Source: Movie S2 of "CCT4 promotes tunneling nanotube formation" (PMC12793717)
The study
CCT4 is one of the eight subunits of the chaperonin TRiC, but it can also act as a monomer. The authors express fluorescently tagged CCT4 in cultured mammalian cells, using a GFP-tagged form known not to enter the chaperonin oligomer and an mCherry-tagged version, and test whether monomeric CCT4 affects tunneling nanotubes (thin membrane channels between cells) and the cytoskeleton.

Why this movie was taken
To look at the tubulin cytoskeleton in live cells. Neuro2A (mouse neuroblastoma) cells were co-transfected with mCherry-CCT4 and GFP-alpha-tubulin and imaged on a confocal microscope (Zeiss LSM710) in a glass-bottom dish. Green is GFP-alpha-tubulin; the mCherry-CCT4 channel does not appear in the frames seen. Single panel, 60 frames, with no printed clock, labels or scale bar; the frame interval and pixel size of this movie are not stated. A companion movie shows GFP-alpha-tubulin in cells expressing mCherry alone as the control. The file was matched to its caption; nothing in the frames labels it.

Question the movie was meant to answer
Where is GFP-tubulin found in cells expressing mCherry-CCT4, and how, if at all, does its distribution change over time?

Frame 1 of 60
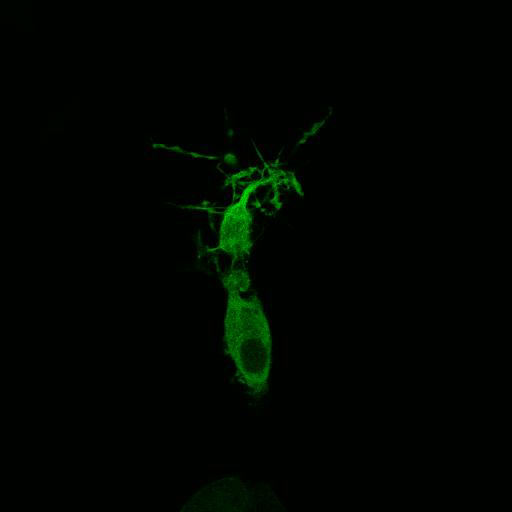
Two Neuro2A cells lie end to end, expressing GFP-alpha-tubulin, which pairs with beta-tubulin and enters microtubules while also remaining as soluble dimer. Microtubules normally grow and shrink at their ends, support neurites and carry cargo. TRiC folds newly made tubulin and actin, so CCT4 could affect the cytoskeleton through the chaperonin, but the experiment asks whether its monomer acts separately. The mCherry signal is not visible, so CCT4 levels in these cells cannot be judged.

The upper cell is strongly polarised: its body narrows into a thick process that bends and breaks up into a branched arbor. Tubulin is brightest at the base and along the shaft, with faint lengthwise strands, probably because microtubules converge and bundle there. Thin, partly beaded tubulin-containing processes also extend around it; they could be neurite branches, retraction fibres or nanotubes, and none can yet be shown to connect two cells. The lower cell is smoother, with grainy cytoplasmic tubulin mixing polymer and dimer, and a dark oval nucleus that largely excludes it. It sends a rounded lobe toward its neighbour, where fine strands span the narrow gap. A third, much dimmer cell probably expresses less reporter or lies out of focus. Whether any of this depends on CCT4 requires the mCherry control.

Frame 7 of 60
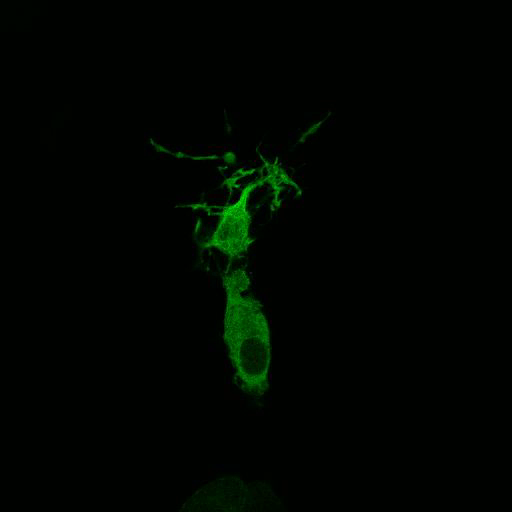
The upper cell is remodelling its outline while the lower cell holds its shape. Its barrel-shaped body becomes triangular as the rear edge widens by almost half, one rear corner drawing out into a short flank protrusion, well behind the straight side process at the shoulder, and a small spike forming at the opposite corner. Such a spread base suggests new protrusion or adhesion there, with actomyosin pulling the cell between its anchors and microtubules adapting to the new shape; actin and adhesions are unlabelled, so this is a guess. A dimmer centre emerges in the body, probably the nucleus excluding tubulin as the cell flattens or the focus shifts.

The main process keeps its width and its tubulin, while its terminal branches rearrange, one tapering into a hook. The long beaded process bends at its tip while its swellings shift, so it is flexible; whether the beads carry cargo is unclear. The lower cell keeps its lobe. Of the strands across the gap, one becomes dominant and by frame 7 runs from the upper cell's rear edge to the lobe, a possible tubulin-containing contact, although overlap would look the same. Tubulin shows no clear transfer between the cells.

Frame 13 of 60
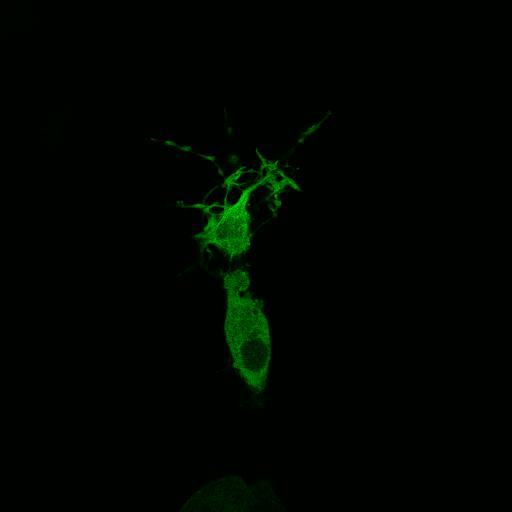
The upper cell is building out one flank while making and losing thin contacts elsewhere. Next to its body, an isolated tubulin-containing spur gains visible links to the body and widens by frame 13 into a ragged, sheet-like extension with pointed tips. This is probably an actin-driven protrusion that tubulin fills. A line of tubulin sharpens along the same flank, consistent with bundled microtubules running toward the main process.

The strand from its rear edge to the lower cell's lobe brightens to a continuous line by frame 10, then is lost by frames 12–13, so this contact was short-lived: it detached, withdrew or left the focal plane. On the opposite flank, the corner spike lengthens at frame 8 toward a fine filament hanging from the arbor. The spike shrinks back, but from frame 11 a faint thread spans almost from the arbor's hanging branch to that flank, perhaps a retraction fibre or a link between two parts of one cell.

A thin process from the cell's shoulder to the side branches becomes clearer, and the long beaded process now seems to reach those branches as its round swelling fades. The lower cell's nuclear border stays sharp throughout, so a general loss of focus does not explain these changes, though single processes may tilt out of the plane. Tubulin shows no clear transfer between the cells.

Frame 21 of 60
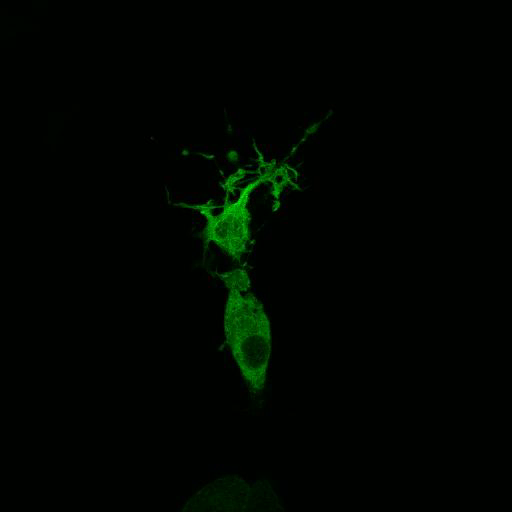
The upper cell turns its ragged flank protrusion into a sturdier part of the body. The pointed tips withdraw by about frame 16, and the rest fills in as a smooth, tubulin-rich arm running up to the side process, with a gap left between them. This looks like selective stabilisation: actin-rich edges probably explore, and microtubules then occupy the part that stays. A dim oval with a clearer border emerges beside this arm, most likely the nucleus, with microtubules passing around it.

Elsewhere, a hanging branch of the arbor condenses from loose strands into a compact club, probably by retraction, while the main shaft stays bright. The fine thread between that branch and the body's flank stays taut and straight through frame 19, then fades as the club forms, so the link was probably given up or pulled away. The long beaded process loses its outer signal by frame 16, but a fine outer strand and a bead return at frames 19–20, so it has probably moved through the focal plane rather than broken for good. The lower cell's lobe becomes more angular and sprouts fine spikes at the gap, but no continuous bridge or tubulin transfer is visible.

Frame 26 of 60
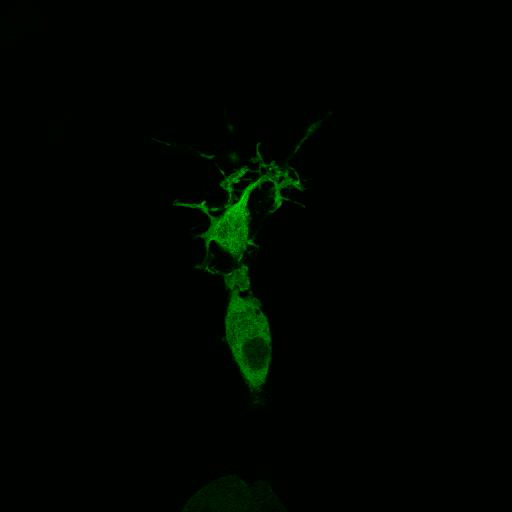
The two cells now come close to meeting beside the gap. A thin process descending from the upper cell's flank grows clearer and approaches strands reaching sideways from the lower cell's lobe, almost closing a loop. Like the brief strand across the gap at frames 7–11, this is a candidate tubulin-containing contact, but touching tips, crossing filopodia or a retraction fibre could look the same, and neither cell visibly gains tubulin. The upper cell's rear edge also tapers to a point directly above the lobe, with a short strand bridging most of the remaining gap at frame 26.

The arbor's compact club reopens: it thins into a curved tip by frame 25 and carries a fine side spike by frame 26, so its condensation was a reversible pause. The straight strand from the side process to the main shaft's base holds through frame 25, then bends and loses its link there, as if tension were released.

The beaded process shows its outer length again through frame 24, supporting persistence rather than breakage. Its beads, the round body and the separate long process on the arbor's far side then dim together by frame 26, while body fibres sharpen, probably because focus moves toward the substrate.

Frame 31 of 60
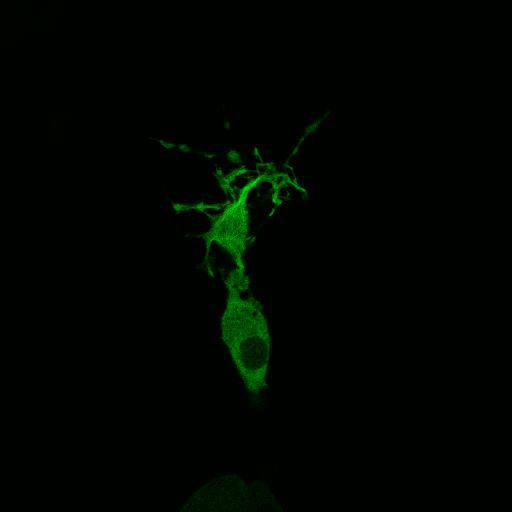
The upper cell now extends a tubulin-rich tail from its rear tip that bridges the gap almost at once: it touches the lower cell's lobe at frame 27, with the weakest point of the link nearly twice as bright as at frame 26, and thickens into a broad junction by frame 29. Its continuity with the cell body suggests microtubules extend into it, but it is broad and tapering, more like a cell-body extension than a nanotube, and close apposition would look the same as open cytoplasm. The lobe narrows and rounds after the tail arrives, perhaps under tension, yet neither cell visibly gains tubulin.

The side contact does not last: the lobe's sideways strands fade after frame 27 and the descending process hangs free, so it was probably touching tips or crossing filopodia. The strand from the side process to the main shaft's base is joined again by frame 28, so its earlier loss was not a lasting release. A fine straight thread again runs between the body's spike and the hanging branch in frames 26–29, then almost fades, so the upper cell has remade the link along the path it used earlier. The beads and round body brighten again, favouring a returning focal plane over tubulin delivery.

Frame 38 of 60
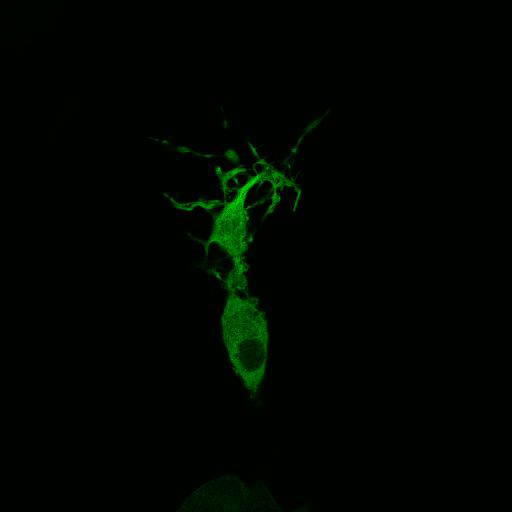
The junction between the two cells persists while the upper cell tightens around it. Its tail stays in contact with the lobe through frame 38, but the join becomes ragged, with fine spikes and small bulges suggesting active membrane and actin. The lobe's neck to the lower body, which was well joined before the tail arrived, narrows to about half of its early width by frames 37–38, as if drawn out between two pulling cells. The tail is denser in tubulin than the lobe and the change between them is abrupt, which argues against free mixing, though differences in thickness or polymer would also leave a step. Neither cell visibly gains tubulin.

The upper body narrows from triangle to column, its dim nuclear oval re-emerges with tubulin streaks alongside, and its flank becomes bristly by frames 37–38, perhaps as wider attachments retract. The descending process loses its outer part by frame 33, leaving a faint veil beside the lobe, and strands return there by frame 36.

The side process separates into two strands and pushes out a thin, bent whisker from its tip by frame 33, while an arbor tip straightens into a rod, consistent with bundled microtubules. The fine thread to the hanging branch reappears through frame 37, then fades as a beaded link nearer the shaft sharpens: transient contacts, or shifting focus.

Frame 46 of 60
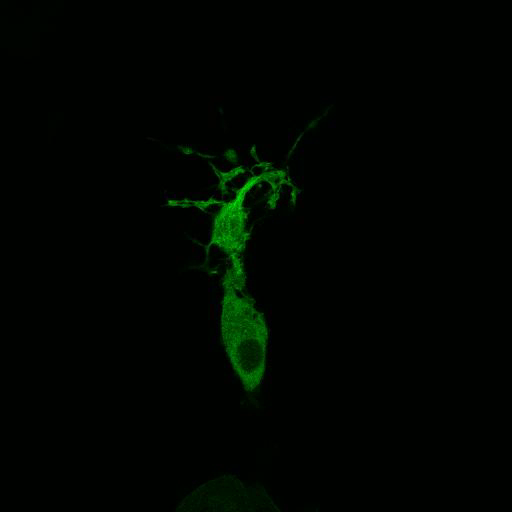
The junction holds while the lobe joins more broadly to the lower cell: its neck, at its narrowest near frame 38, is almost twice as wide by frame 46. This fits the lobe being part of the lower cell. The upper cell's tail keeps its width and stays continuous, although its weakest point, at the upper body's rear edge, dims by about a fifth at frame 46. The beaded process and the separate long process beyond the arbor also dim at frames 45–46, so a focus shift explains this better than a withdrawing contact. Neither cell visibly gains tubulin.

The upper cell's wavy side process straightens by about frame 41, and its thin terminal whisker is gone by frame 42, leaving a shorter process with a blunt end. The slack may have been taken up by pulling or by the whisker's retraction; its paired strands are probably microtubule bundles. The strand joining it to the side branches fades by frame 46, and those branches lose their looped shape. The beaded link to the hanging branch is gone by frame 42, and the arbor's straight rod breaks down into short clumps, so neither was lasting. The main shaft stays tubulin-rich throughout, the stable core of a constantly rearranging arbor.

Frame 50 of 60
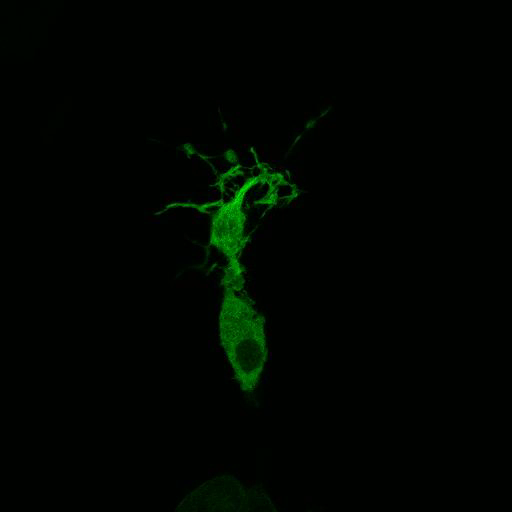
The upper cell keeps its hold on the junction: its rear edge draws into a cone running into the tail, which is bright again from frame 47, so the contact did not break at frame 46. The lobe stays joined to the lower cell along one side, and neither cell visibly gains tubulin, so contact still need not mean open cytoplasm.

The side process's paired strands come together into one slimmer, tapering process, probably by microtubule bundling. At frame 50 a thin, bent extension appears beyond its tip, adding about a fifth to its length within one frame. This resembles the whisker seen before frame 42 and could be rapid outgrowth of a thin protrusion or one swinging into the focal plane.

The arbor loosens into a mesh, and its hanging club swings into a spur pointing back toward the shaft. A spike grows from the lower flank by frames 48–49, and by frame 50 a faint, broken line of tubulin almost reaches that branch. Such a link has now formed along this path repeatedly, favouring recurrent probing or a persistent thread passing through focus. The strand from the side branches to the side process also returns.

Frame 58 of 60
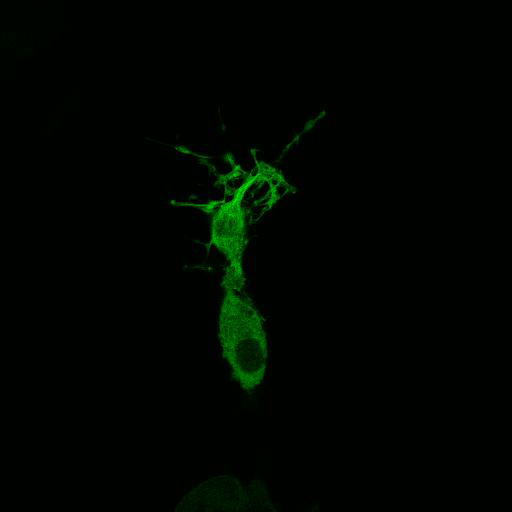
The upper cell's side process loses its thin outer extension. The extension keeps its reach but swings sideways through frame 54, then is gone at frame 55, shortening the process by about a quarter and leaving a blunt, knobbed tip that persists. The thicker shaft hardly moves. The tip could have been withdrawn after losing its hold, but it was already swinging freely and had appeared as suddenly at frame 50, so movement out of the focal plane is as likely as recoil. The process's base thickens by frame 58, probably as tubulin and cytoplasm gather there.

The broken link from the lower flank to the hanging branch becomes almost continuous in frames 51–53, then parts from frame 54. Its lower end fades while its upper end meets a new spike from the upper flank in frames 55–57, forming a V. The upper cell therefore drops one contact and makes another between its body and its own arbor. The hanging spur opens into parallel strands.

A stalk now ties the round body to the side branches, so it is probably a branch's terminal swelling. The tail stays against the lobe, yet neither cell visibly gains tubulin. Tubulin keeps its overall distribution, densest in the main shaft; only the control movie can show whether CCT4 matters.

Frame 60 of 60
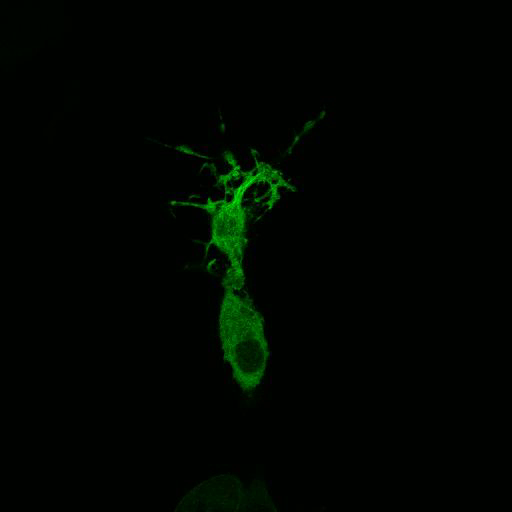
A thin process beside the junction appears to lose its outer hold and buckle. The strand lying sideways next to the lobe is straight at frame 58; its inner end thickens at frame 59 and curls into a hook by frame 60 as the outer part fades. The upper cell's descending process now reaches almost to the hook, so the two may be one bent process. Curling fits a slack strand with stiff microtubules inside after tension is lost, though the outer end could simply have left focus.

In the arbor, the strands near the upper flank thin out and the hanging spur's parallel strands shorten into clumps, continuing the retraction. The side process keeps its shortened length and blunt tip, so its outer extension has not returned.

The tail still abuts the lobe with no visible tubulin gain in either cell. Across the movie, tubulin stays concentrated in the main shaft and fills the cell bodies, while the fine processes keep changing; without the control, none of this can be attributed to CCT4.

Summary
Neuro2A cells carry GFP-alpha-tubulin both as soluble dimer and in microtubules, which stiffen processes and support transport while actin, unlabelled here, probably drives edge protrusion. The frame interval is unknown, so times are frame numbers.

The upper cell keeps a tubulin-rich main shaft throughout, while its finer processes keep changing. Its body broadens to a triangle by frames 7–13, builds a flank arm by frame 21, and narrows to a column by frame 38. Its side process twice carries a thin tip extension (frames 33–41 and 50–54) that disappears and leaves the thicker shaft in place. Arbor branches condense, reopen and retract, and a fine thread repeatedly links the arbor to the cell's own flank (frames 11–20, 26–37, 48–53).

The lower cell changes less and keeps a clear, tubulin-poor nucleus. A thin strand briefly joins the upper cell's rear edge to the lower cell's lobe (frames 7–11) and is lost by frames 12–13. The upper cell's rear tail reaches the lobe at frame 27, is a firm junction by frame 29, dims slightly near frame 46 without narrowing, and lasts to frame 60. There is no sign of tubulin transfer: the lower body's tubulin signal changes by only about 5%, and most of the upper body's small rise comes before the junction forms.

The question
The movie answers this partly. GFP-tubulin fills both cell bodies, is largely excluded from the lower nucleus, and is densest in the upper cell's main shaft, with much in its arbor (frames 1, 21, 50, 60). It also occupies thin, sometimes beaded processes and, from frame 27, the junction with the lobe. This overall pattern persists; what changes is the shape and contacts of the processes that contain tubulin. Focus shifts could explain some fading and return, as near frames 26 and 45–46, when several separate processes dim together.

The movie does not show whether the junction is a nanotube or has open cytoplasm. Nanotubes are defined as connections held above the substrate (PMC7544914), which one focal plane cannot test. mCherry-CCT4 is not visible, so its level cannot be judged. The control movie shows one cell with mCherry alone: its tubulin is also densest in its main process, but it has a few smooth processes and no arbor. One cell or pair per condition, with unknown intervals, cannot assign the difference to CCT4. Other work links monomeric CCT4 to protrusions through p150Glued and microtubules (cited in PMC6972895), so an effect on processes is plausible.

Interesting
1. The side process gains a thin extension within one frame (frame 50) and loses it within one frame (frame 55), shortening by about a quarter. This could be rapid growth and withdrawal of a thin protrusion, or one swinging through the focal plane; a tension-driven recoil is possible but less certain because the tip was already swinging. Confidence in the length change is good and in its cause low. Fast z-stacks with a membrane marker, plus adhesion imaging, would test it.

2. The broad tail–lobe contact persists although finer contacts come and go (frames 27–60), and the tail stays denser in tubulin than the lobe. It could be adhesion, a remnant of division, or a cytoplasmic bridge. The contact is clear, but its type is uncertain. A membrane marker with z-stacks, a midbody marker, and photoactivating tubulin in one cell would separate these.

3. Long processes carry swellings that shift or reappear (frames 1, 21, 31, 60). They could hold cargo, or be varicosities formed under membrane tension. Confidence is low because focus varies. Fast z-stacks with organelle and membrane markers, plus osmotic or microtubule perturbation, would help.

